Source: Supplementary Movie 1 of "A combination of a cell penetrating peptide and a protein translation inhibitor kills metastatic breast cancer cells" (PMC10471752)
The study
The authors work with a cell penetrating peptide, NAF-1 44-67, derived from the human NEET protein NAF-1 (CISD2). They compare human breast cancer cell lines with MCF-10A, a control human breast epithelial line, for their response to the peptide, alone or with the protein synthesis inhibitor cycloheximide, and for their appearance and behaviour in culture.

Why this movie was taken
It shows untreated MCF-10A cells, with no peptide and no cycloheximide, for comparison with matching movies of untreated MDA-MB-231 and MDA-MB-157 cells. Live cells were filmed in a plate at 37 °C and 5% CO2 on an automated microscope. There is a single panel: a grey transmitted-light image (the paper calls it phase contrast). Any red overlay is probably propidium iodide, the dead-cell dye used in the paper's cell death assays, but the caption for this movie does not say so. The printed clock (h:mm:ss) runs from 0:00:00 to 19:59:18. Scale bar 100 µm.

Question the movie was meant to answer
What do untreated MCF-10A cells look like, and how do their position, shape, contents and edges behave over time?

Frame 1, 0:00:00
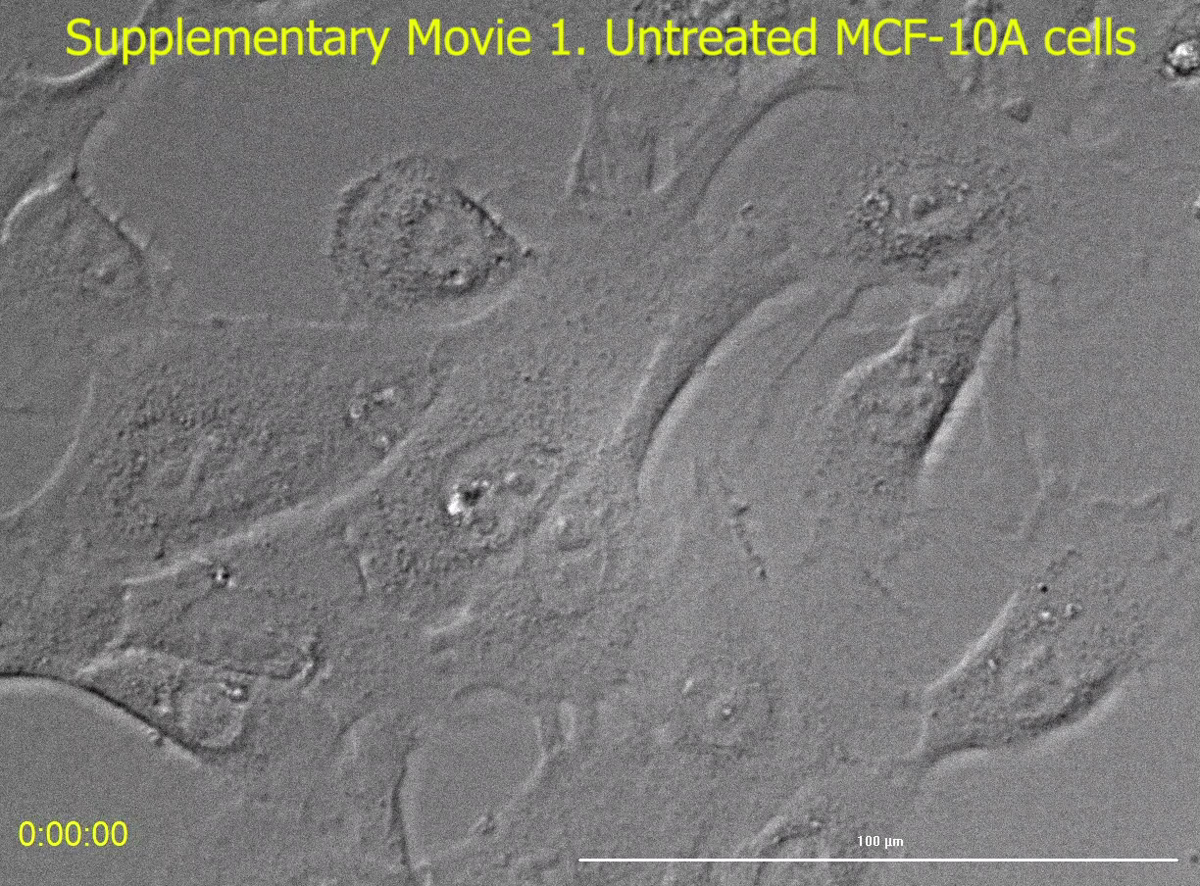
MCF-10A cells are non-tumorigenic human breast epithelial cells that grow attached to the dish. In such cells, actin polymerisation pushes out thin lamellae, integrin adhesions anchor them, and myosin II pulls the rear and the unattached edges inward. Where neighbours meet, cadherin junctions can hold them together, but in sparse culture the cells also crawl and rearrange. With no peptide or cycloheximide present, this movie probes that baseline: how far control cells move, reshape and shuffle their contents, and whether they stay alive.

At the start, the cells form a loose, subconfluent patch, mostly flat and well spread, with bare substrate still open between them. Their granular cytoplasm gathers around the nuclei, some with visible nucleoli, and thins into almost featureless lamellae; the granules are probably a mix of mitochondria, lysosomes and lipid droplets, which this unlabelled image cannot separate. The cell in the close-up borders a gap with a long, smooth, concave edge, the shape expected of a contractile actin bundle strung between adhesions, while the narrower cell beside it has a thicker, steeper body. Several cells carry bright vesicles, but none shows blebbing or an evident dead-cell signal, so the population looks adherent and healthy. One frame cannot yet show which edges are advancing.

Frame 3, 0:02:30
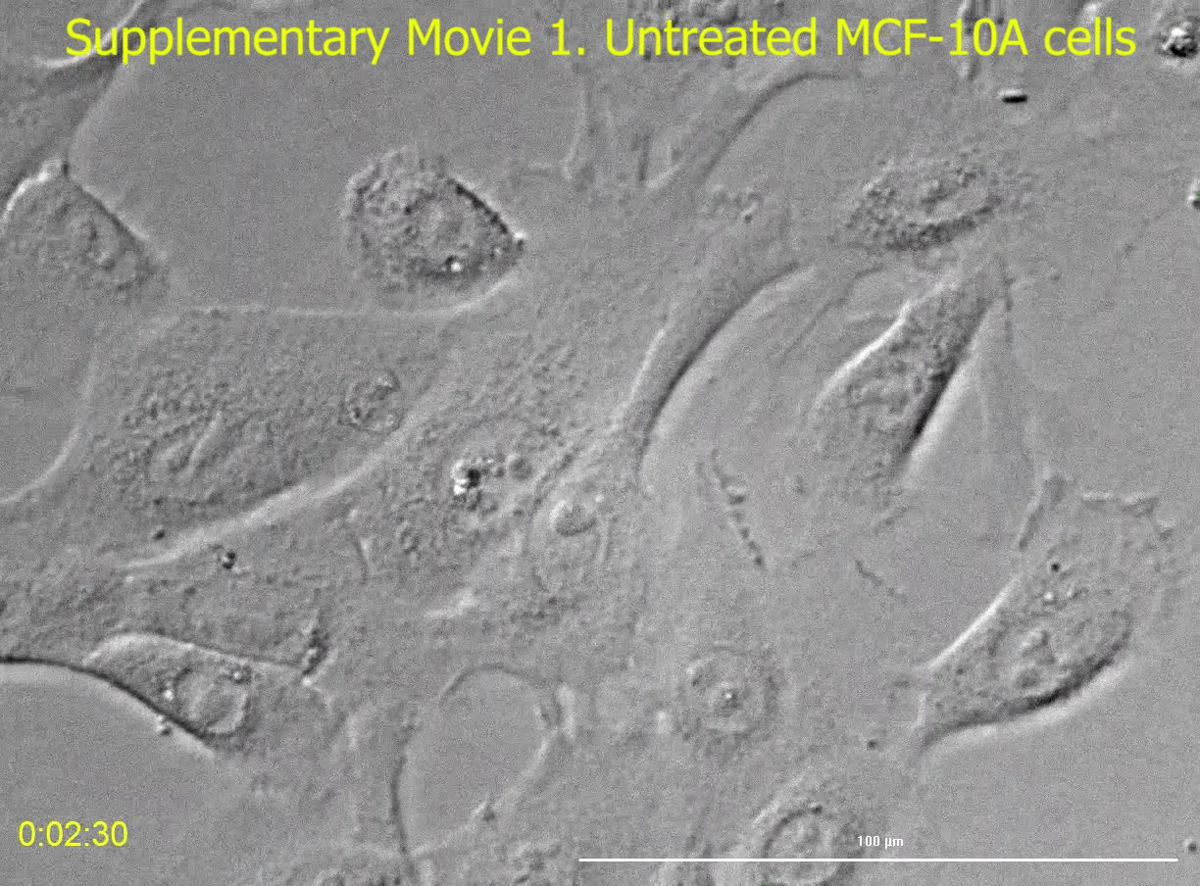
The MCF-10A cells are already remodelling within two and a half minutes, but by only one or two micrometres each and without losing their hold on the dish. All the cells shift together by about 2 µm, probably as the plate settles on the microscope, so only movement beyond that is their own. Allowing for it, the narrow cell's free tip has moved roughly 1–2 µm away from its attached upper end, lengthening its straight, steep side. This probably reflects actin-driven extension, though one interval cannot separate that from passive pulling by neighbours. The isolated cell near the large upper gap has drawn its outer margin slightly inward, as actomyosin contraction could do, while the bright vesicle cluster in a central cell has moved only about 1 µm relative to a neighbouring nucleus.

Sharper focus explains much of the clearer nuclei and edges, so these do not show thickening. It also reveals beaded lines in the flat zone around the narrow cell, probably overlapping lamellar margins or cell contacts; some of the space I called bare substrate may therefore be covered by very thin cytoplasm. No cell blebs or detaches.

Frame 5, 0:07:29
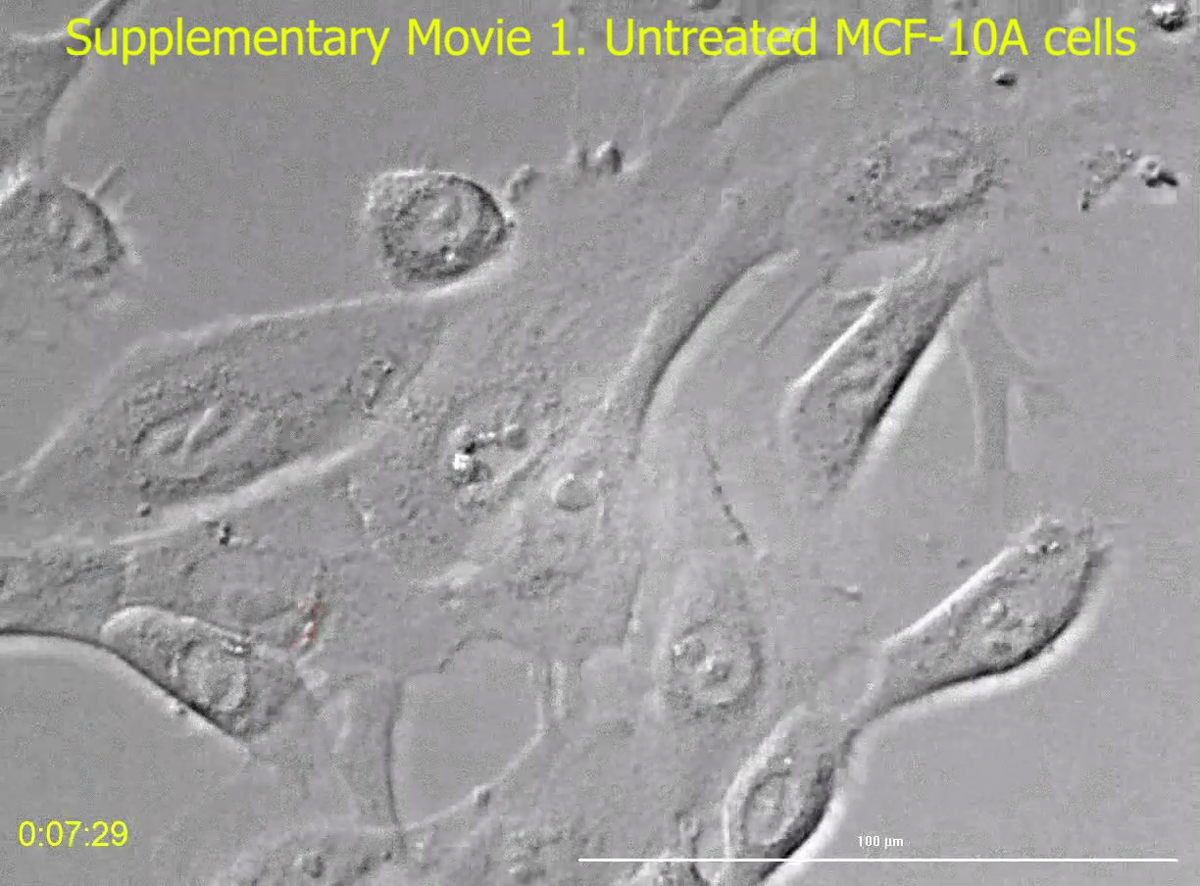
Contraction now outpaces spreading in several MCF-10A cells, and some weak contacts give way. The cell bordering the open area at the lower right has drawn in its broad, ruffled end by about 10 µm, progressively over five minutes, becoming narrow and steep-sided. The isolated cell by the upper gap has also compacted, but its nucleus remains visible, arguing against mitotic rounding. In the second half of the interval, the thin bridge between the large left-hand cell and its upper neighbour is lost; the neighbour pulls back, leaving fine spikes that are probably retraction fibres still held by adhesions.

Myosin II pulling against yielding adhesions and junctions would explain this, although a response to transfer or illumination is possible. Beside the narrow cell, whose tip keeps advancing, thin cytoplasm has resolved into a branched strand, supporting the hidden-lamella idea. A few red specks now lie near a contact on the left, but no nucleus is labelled, so they do not show cell death.

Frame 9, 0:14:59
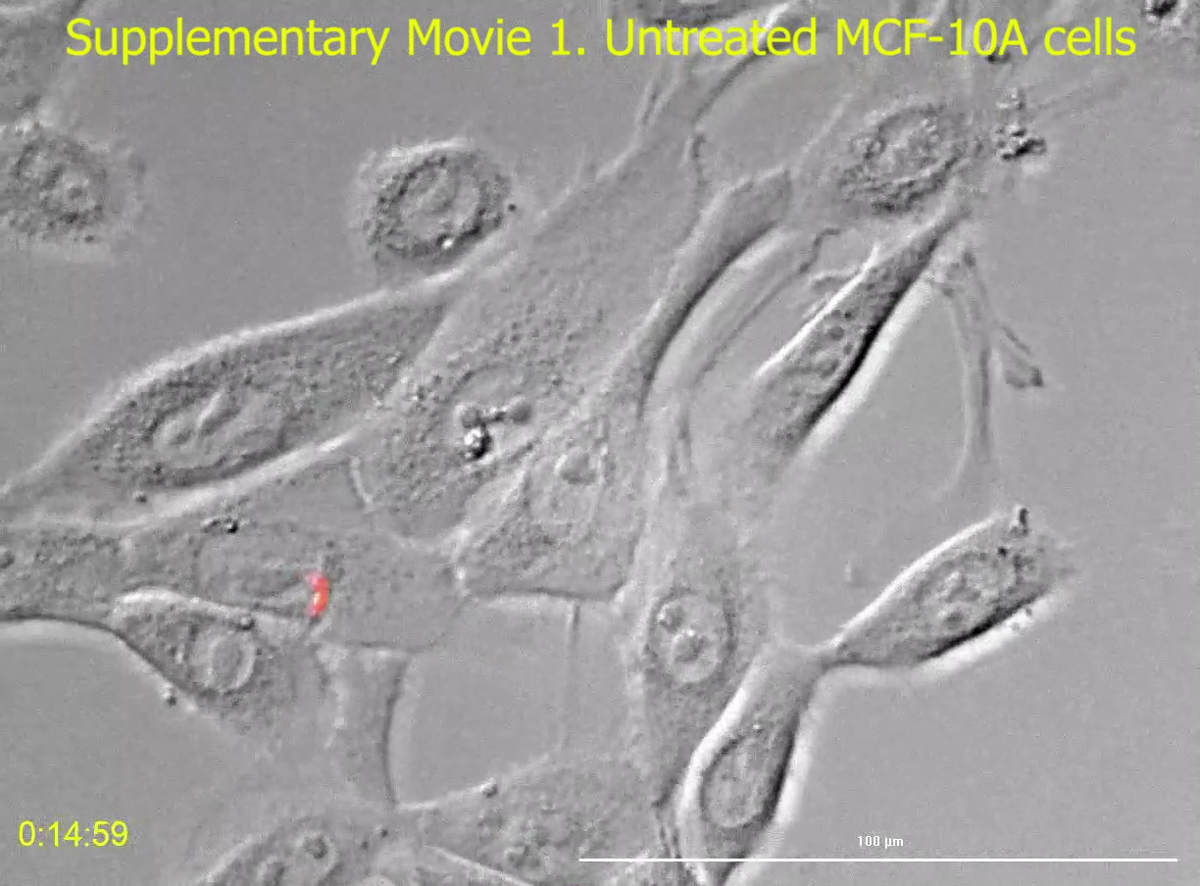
The thin sheets linking these MCF-10A cells are giving way, so the patch opens while the cell bodies stay anchored. Most abruptly, between about 10 and 12.5 minutes, cytoplasm beside the lower central gap withdraws. The gap widens to about 40 µm, leaving a straight cell margin above it and fine threads across it, probably retraction fibres. The cell with prominent nucleoli also loses its thin skirt toward the narrow cell, confirming that earlier "bare" areas were partly covered. Myosin II tension breaking weak adhesions fits this speed. The lower-right cell now joins its neighbour through a neck only a few micrometres wide.

Spreading continues elsewhere: the isolated cell regains a low fringe, supporting transient contraction over mitotic rounding. The narrow cell's tip swings toward its neighbour, then partly withdraws, so its advance was not steady.

By 10 minutes, the red specks have become a brighter, compact patch. No nucleus fills and nearby cells stay spread, so labelled debris is likelier than a dying cell.

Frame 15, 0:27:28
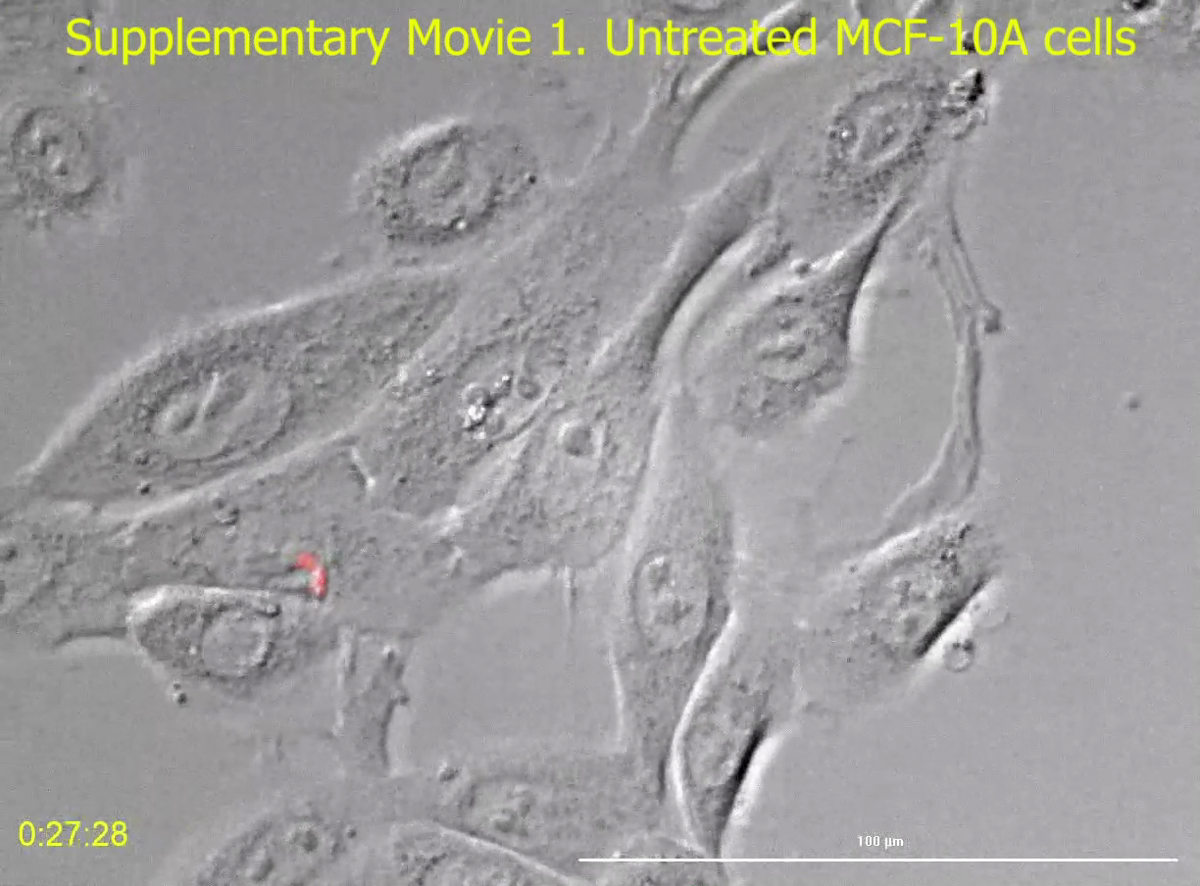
The balance tips from contraction back to spreading, and two spindle-shaped MCF-10A cells flatten and reorient within about ten minutes. The narrow cell broadens slowly at first, then quickly between about 20 and 25 minutes. Its nucleus moves roughly 10 µm and its body nearly doubles in width, leaving a tapered tail attached above. Its steep side becomes concave, probably because actin pushes a broad front sideways while tension persists along the tail.

The lower-right cell flattens too, drawing in its far end by about 10 µm while granular, faintly ridged cytoplasm fills the corner around its thin neck. This suggests Rac-driven lamellar spreading toward its neighbours, although it cannot show whether junctions formed or the sheets merely overlap. The curved strand now reaches that cell's upper margin.

The vesicle beside this cell drifted in from open medium, so it is not a bleb. The isolated cell keeps spreading, further weakening the mitotic-rounding idea. The labelled patch is now a crescent, but still fills no nucleus.

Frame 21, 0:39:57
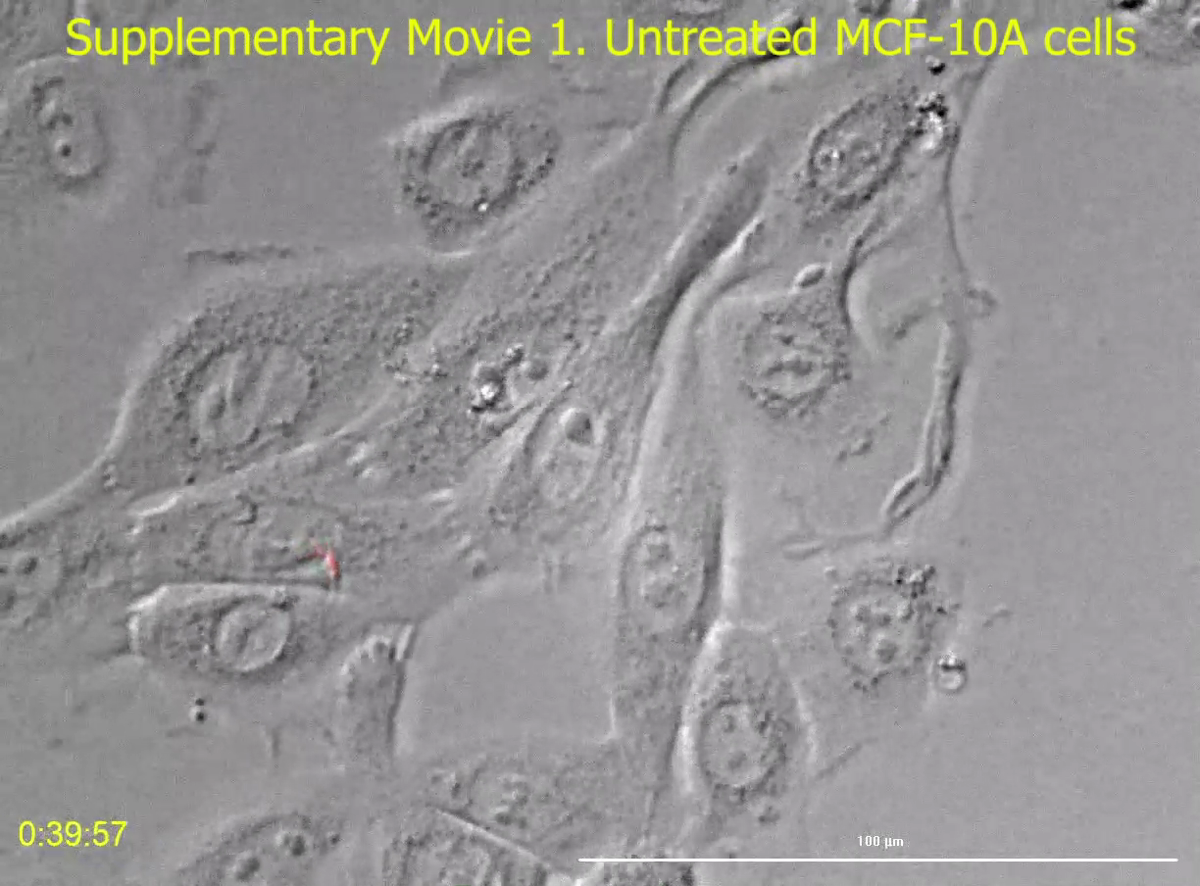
Spreading wins along the patch's open side, where two more steep MCF-10A margins flatten in turn. The spindle-shaped cell below the narrow cell loses its steep side by about 32 minutes and widens from roughly 12 to 20 µm. The lower-right cell keeps its straight, steep edge until after 37 minutes, then abruptly loses it, leaving granules close around its nucleus. Probably tension along each edge relaxed and actin pushed out a thin lamella; sharper focus alone would not change the outlines this much. A faint margin beyond both cells supports this.

The large left-hand cell redistributes its cytoplasm: its left end narrows and turns concave, its nucleus shifts about 5 µm inward, and a faint ridge, probably a ruffle, appears beyond its upper side. Another appears beside the cell at the far upper left.

The curved strand now divides into folds at its lower end, suggesting the folded edge of a thin sheet rather than a solitary process. The labelled crescent shrinks to a streak, and still no nucleus fills.

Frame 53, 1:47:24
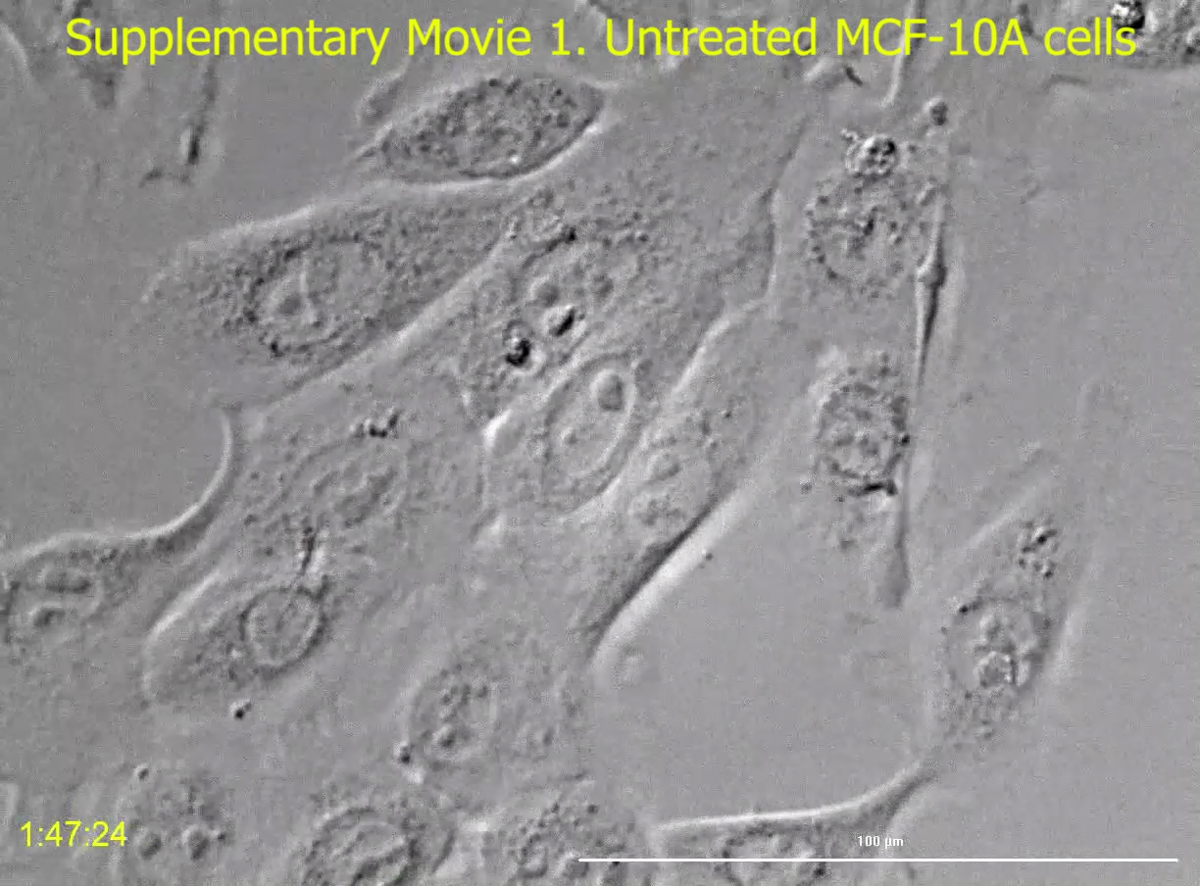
The MCF-10A cells now trade neighbours: contacts fail on the open side while spreading seals a gap deeper in the patch. The narrow cell rounds into a teardrop, then loses its upper tail between about 62 and 75 minutes, its nucleus ending roughly 17 µm away, consistent with rear release after forward pull. From about an hour, the spindle-shaped cell peels off the long central cell. A thin tether survives until about 85 minutes, then the central cell's free margin steepens diagonally, probably as actomyosin tension reorganises. The departing cell keeps a tapered bridge to the lower-right cell.

On the left, the large cell loses its long attachment between 85 and 97 minutes, leaving its neighbour with a smooth concave edge. Meanwhile cells below the lower central gap spread across it, and the formerly isolated cell elongates against the large one.

The curved strand splits and straightens into a tapered process, so a simple sheet fold now looks less likely. The labelled streak disappears without filling a nucleus, again favouring debris.

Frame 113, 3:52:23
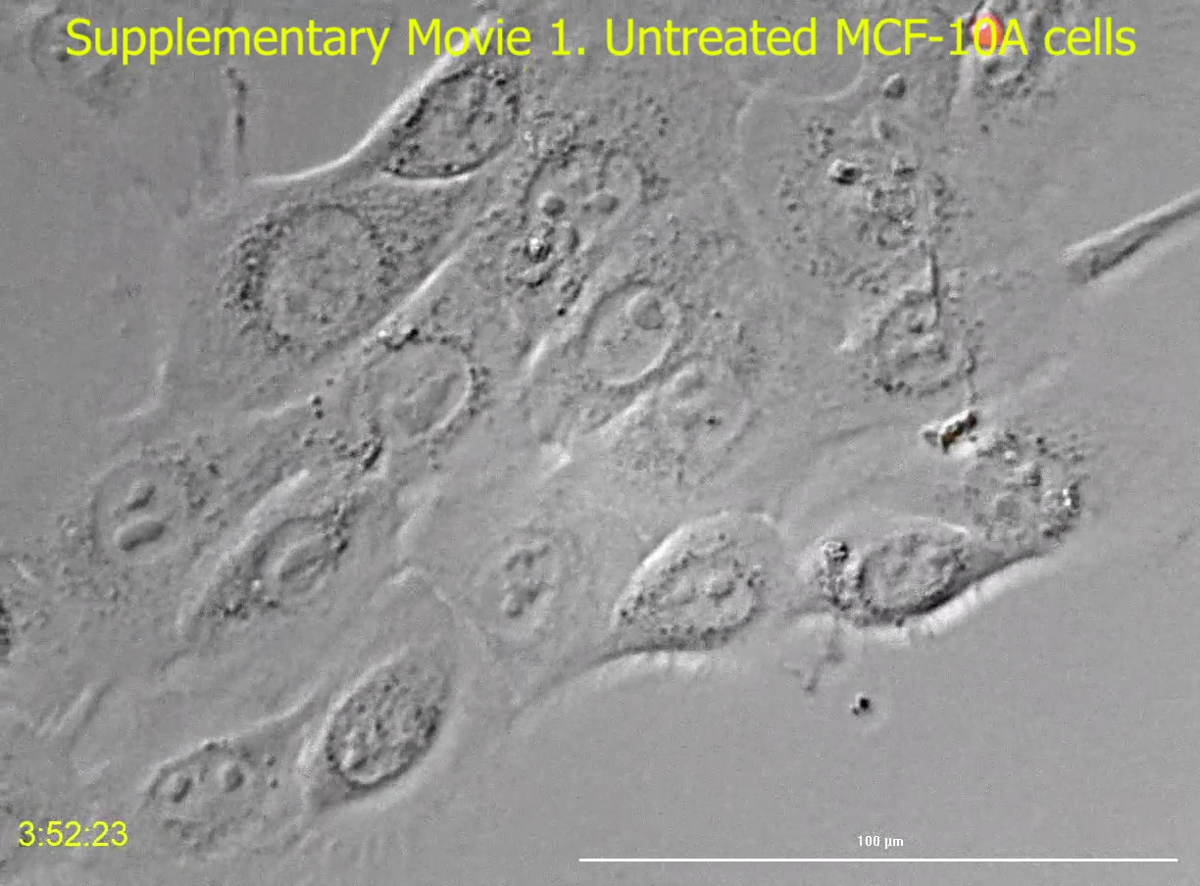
The MCF-10A cells reseal the gap on the open side, reversing much of the separation in my last note. Neighbours first enclose it with a smooth, taut rim, while the central cell's steep diagonal margin flattens into the space by about 2:30. The opening is still about 50 µm wide at 2:50. Its rim then fades and faint ridges, probably ruffles, cross the space at 3:10; a rim returns around a smaller, 35–40 µm gap at 3:32, and by 3:52 no open hole remains. This suggests lamellae advanced, partly withdrew, then advanced again, with rim contraction probably helping.

The two cells below move inward by roughly 40 µm, leaving fine retraction fibres along the patch's new outer edge, so closure also relocates cell bodies. On the left, the large cell rejoins its neighbour as the concave edge disappears.

The tapered process thins to a thread with a compact clump, resembling a retraction remnant. A labelled spot about 5 µm wide brightens on a vesicle-rich cell at the upper right; it could be debris or a dying cell's fragment.

